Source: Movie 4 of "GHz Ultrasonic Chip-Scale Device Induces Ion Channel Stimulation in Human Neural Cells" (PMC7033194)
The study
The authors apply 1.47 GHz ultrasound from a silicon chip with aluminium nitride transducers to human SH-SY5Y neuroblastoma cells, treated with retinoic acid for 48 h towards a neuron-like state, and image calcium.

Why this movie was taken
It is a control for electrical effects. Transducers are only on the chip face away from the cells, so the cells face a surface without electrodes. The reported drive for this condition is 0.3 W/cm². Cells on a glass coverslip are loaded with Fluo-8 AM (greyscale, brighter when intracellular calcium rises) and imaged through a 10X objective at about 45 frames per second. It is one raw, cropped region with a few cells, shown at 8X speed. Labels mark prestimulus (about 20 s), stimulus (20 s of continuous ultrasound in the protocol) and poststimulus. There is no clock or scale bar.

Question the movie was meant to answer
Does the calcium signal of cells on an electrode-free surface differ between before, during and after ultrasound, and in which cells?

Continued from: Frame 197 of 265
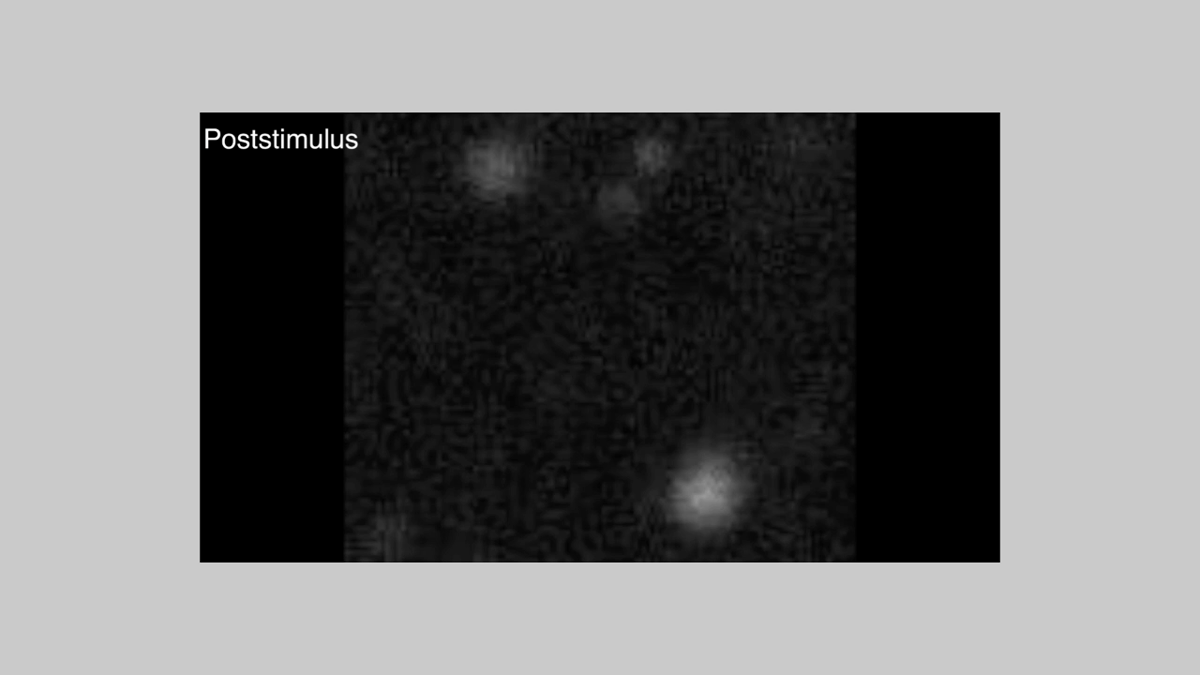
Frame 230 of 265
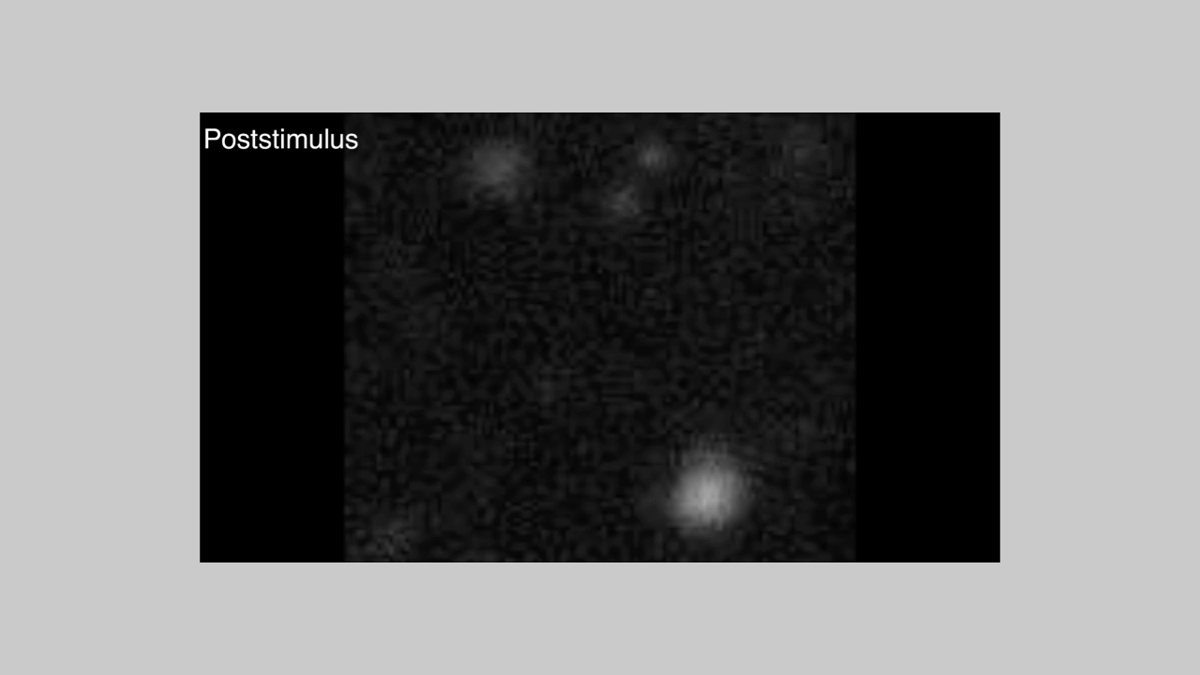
The broader cell has brought its calcium signal back to about its prestimulus level. The fall reaches bottom about 50 s after switch-off, and a small rebound follows over the next few seconds, less than a tenth of its baseline. The return fits pumps and exchangers outpacing a dwindling entry or store release, and the rebound may be a minor second release. Because dye is probably being lost, calcium itself could still be slightly above rest.

The large solitary cell makes a further clear step upward from about 48 s after switch-off and reaches roughly twice its prestimulus signal by about 54 s. Rising calcium so long after the ultrasound needs continued supply. Store-operated entry or repeated store release could provide it, and slower pumping is another possibility. Its stepwise course, climbs separated by flatter stretches, looks more like repeated release or entry episodes than one slow leak.

The faint cell near it fades, then brightens weakly once more. The touching pair stays dim with no late response. Such separate timing fits cell-specific calcium handling, but does not show whether ultrasound started either large rise.

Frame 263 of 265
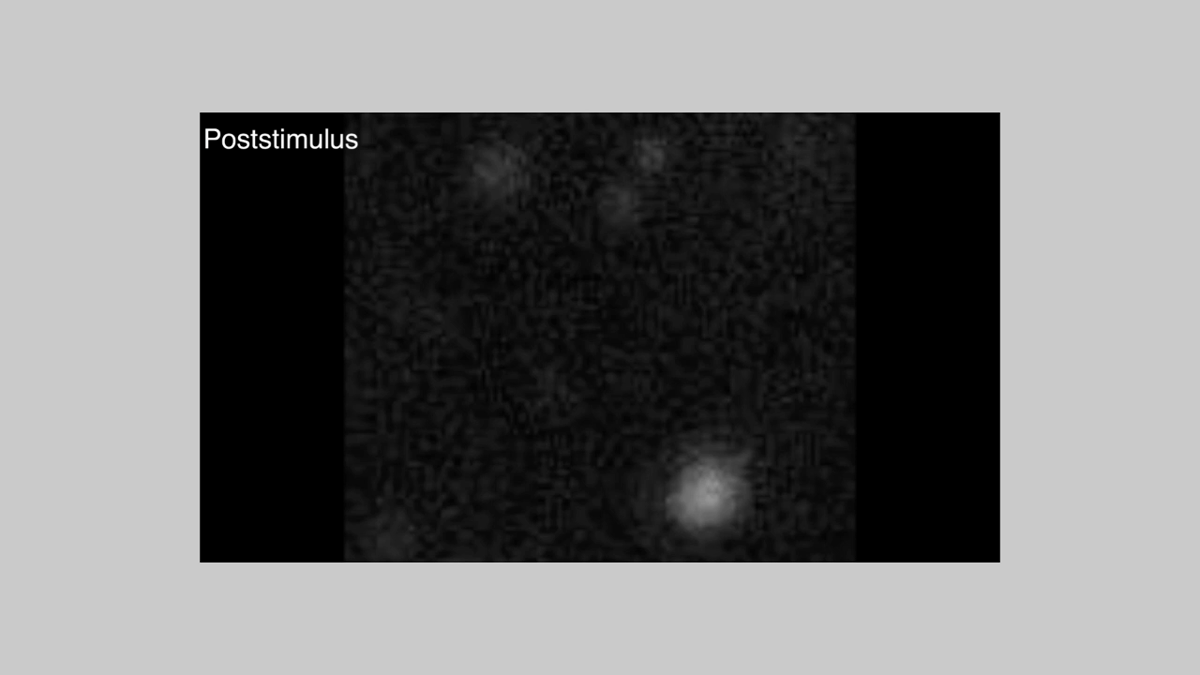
The broader cell's signal keeps falling past its prestimulus level, to about two thirds of it by 69 s after switch-off. Its calcium has probably returned to rest, and the further fall most likely shows the dye loss or bleaching that the touching pair has shown all along. The pair, which never rose, has by now lost between half and two thirds of the signal it started with.

The solitary cell stays almost twice as bright as before ultrasound, but loses a little of its peak. The loss is gradual and no larger than the pair's proportional fading over the same stretch, so it need not mean that calcium is being cleared. With the same dye loss, this cell's true rise would be larger than its brightness shows. It is now by far the brightest cell, whereas the compact pair member led at rest.

On this electrode-free surface, the solitary cell began to rise at about the start of ultrasound and the broader cell at about its end. Direct electrode stimulation is an unlikely cause, but without a sham recording, delayed ultrasound effects, warming and spontaneous activity like the faint cell's remain possible.

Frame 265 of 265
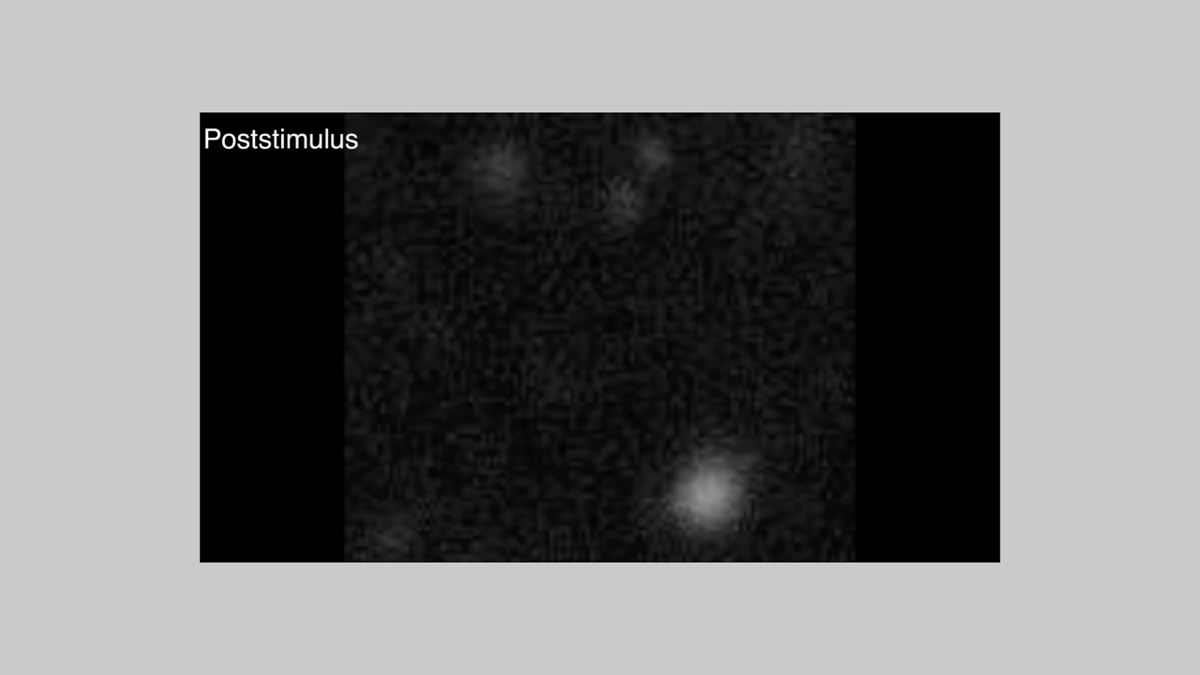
The cells do not visibly change their calcium in this last interval of roughly 0.8 s, so the recording ends about 70 s after switch-off with the solitary cell still almost twice as bright as before ultrasound. Its Fluo-8 signal stays level within the flicker, and two frames are too few to show whether it is recovering. Calcium entry or store release is probably still balancing removal there, and the movie stops before the outcome. The broader cell stays faint, consistent with a transient that is over, and the touching pair remains dim.

The small bump at the solitary cell's edge has been sliding along the cell border for many frames, as a particle carried in the medium would, so it is not a neurite and says nothing about differentiation.

The answer stays cell-specific: the solitary cell rose during ultrasound and stayed high, the broader cell rose around switch-off and recovered, the faint cell fired from just before the stimulus and again later, and the pair showed no rise. The cause remains unresolved.

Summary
Retinoic-acid-treated SH-SY5Y cells keep cytosolic calcium low by pumping it out and storing it in the endoplasmic reticulum. Fluo-8 brightens when entry or store release outpaces that removal. Times assume about 0.4 s per movie frame. Before ultrasound (0 to 20 s), the four brighter cells showed no rise, but a faint cell near the large solitary one lit up about 1 s before the stimulus label.

During ultrasound (about 20 to 40 s), the solitary cell turned upward within about 3 s of the label and climbed to about a quarter above baseline. The faint cell peaked after 4 to 5 s and faded. Afterwards the solitary cell rose in further steps to about twice its baseline by 54 s after switch-off and was still high at the end, about 70 s after.

The broader cell began to rise around switch-off, peaked at nearly twice baseline about 22 s later, and was back at baseline by about 50 s. Removal probably overtook calcium supply there. The touching pair never rose. It faded smoothly from the first frame and lost half to two thirds of its signal without losing sharpness, so bleaching or dye loss is more likely than defocus.

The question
Yes, but only in some cells. The solitary cell is flat before ultrasound, up by about 27% at its end, and up by 60 to 100% from 28 s afterwards. The broader cell shows no clear rise until the last seconds of ultrasound, is about 55% up at 14 s afterwards, peaks at 22 s and then recovers. The pair shows no rise. The faint cell fires from just before the stimulus, and again about 20 to 45 s after it.

Responses on an electrode-free surface make direct electrode stimulation an unlikely cause. The faint cell's early start and its later repeat show that calcium events can occur here without an evident trigger. With so few cells and no sham recording, the movie cannot prove that ultrasound caused either large rise, or exclude warming. The paper's 2 V and 5 V movies also contain single cells that brighten long after the stimulus, while no cell brightens clearly in its gentamicin movie. Gentamicin blocks some mechanosensitive channels, so this fits their involvement, but it is one recording.

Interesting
The solitary cell stays elevated for over a minute after ultrasound stops and climbs in steps. Repeated store release, store-operated entry or slowed pumping could explain this. Retinoic acid lowers store-operated entry in the neuron-like cells of this line but not in the substrate-adherent type (PMC3776921), so the answer may depend on cell type. I am sure of the elevation, but not of its cause. Calcium-free medium, store depletion by thapsigargin, or an Orai blocker would test it, alongside sham runs.

The faint cell starts firing just before the solitary cell turns upward, and fires again during the solitary cell's second climb. A diffusing messenger such as ATP could link them, or the timing may be chance. I am fairly sure of the events and unsure of a link. Blocking purinergic receptors, in longer recordings without ultrasound, would test this.

The pair fades from the start, so the same dye loss in the other cells would make their true rises larger than they look, and could hide small rises in the pair. I am sure of the fading, and unsure whether calcium contributes. A ratiometric dye such as Fura-2, with focus control, would separate these.

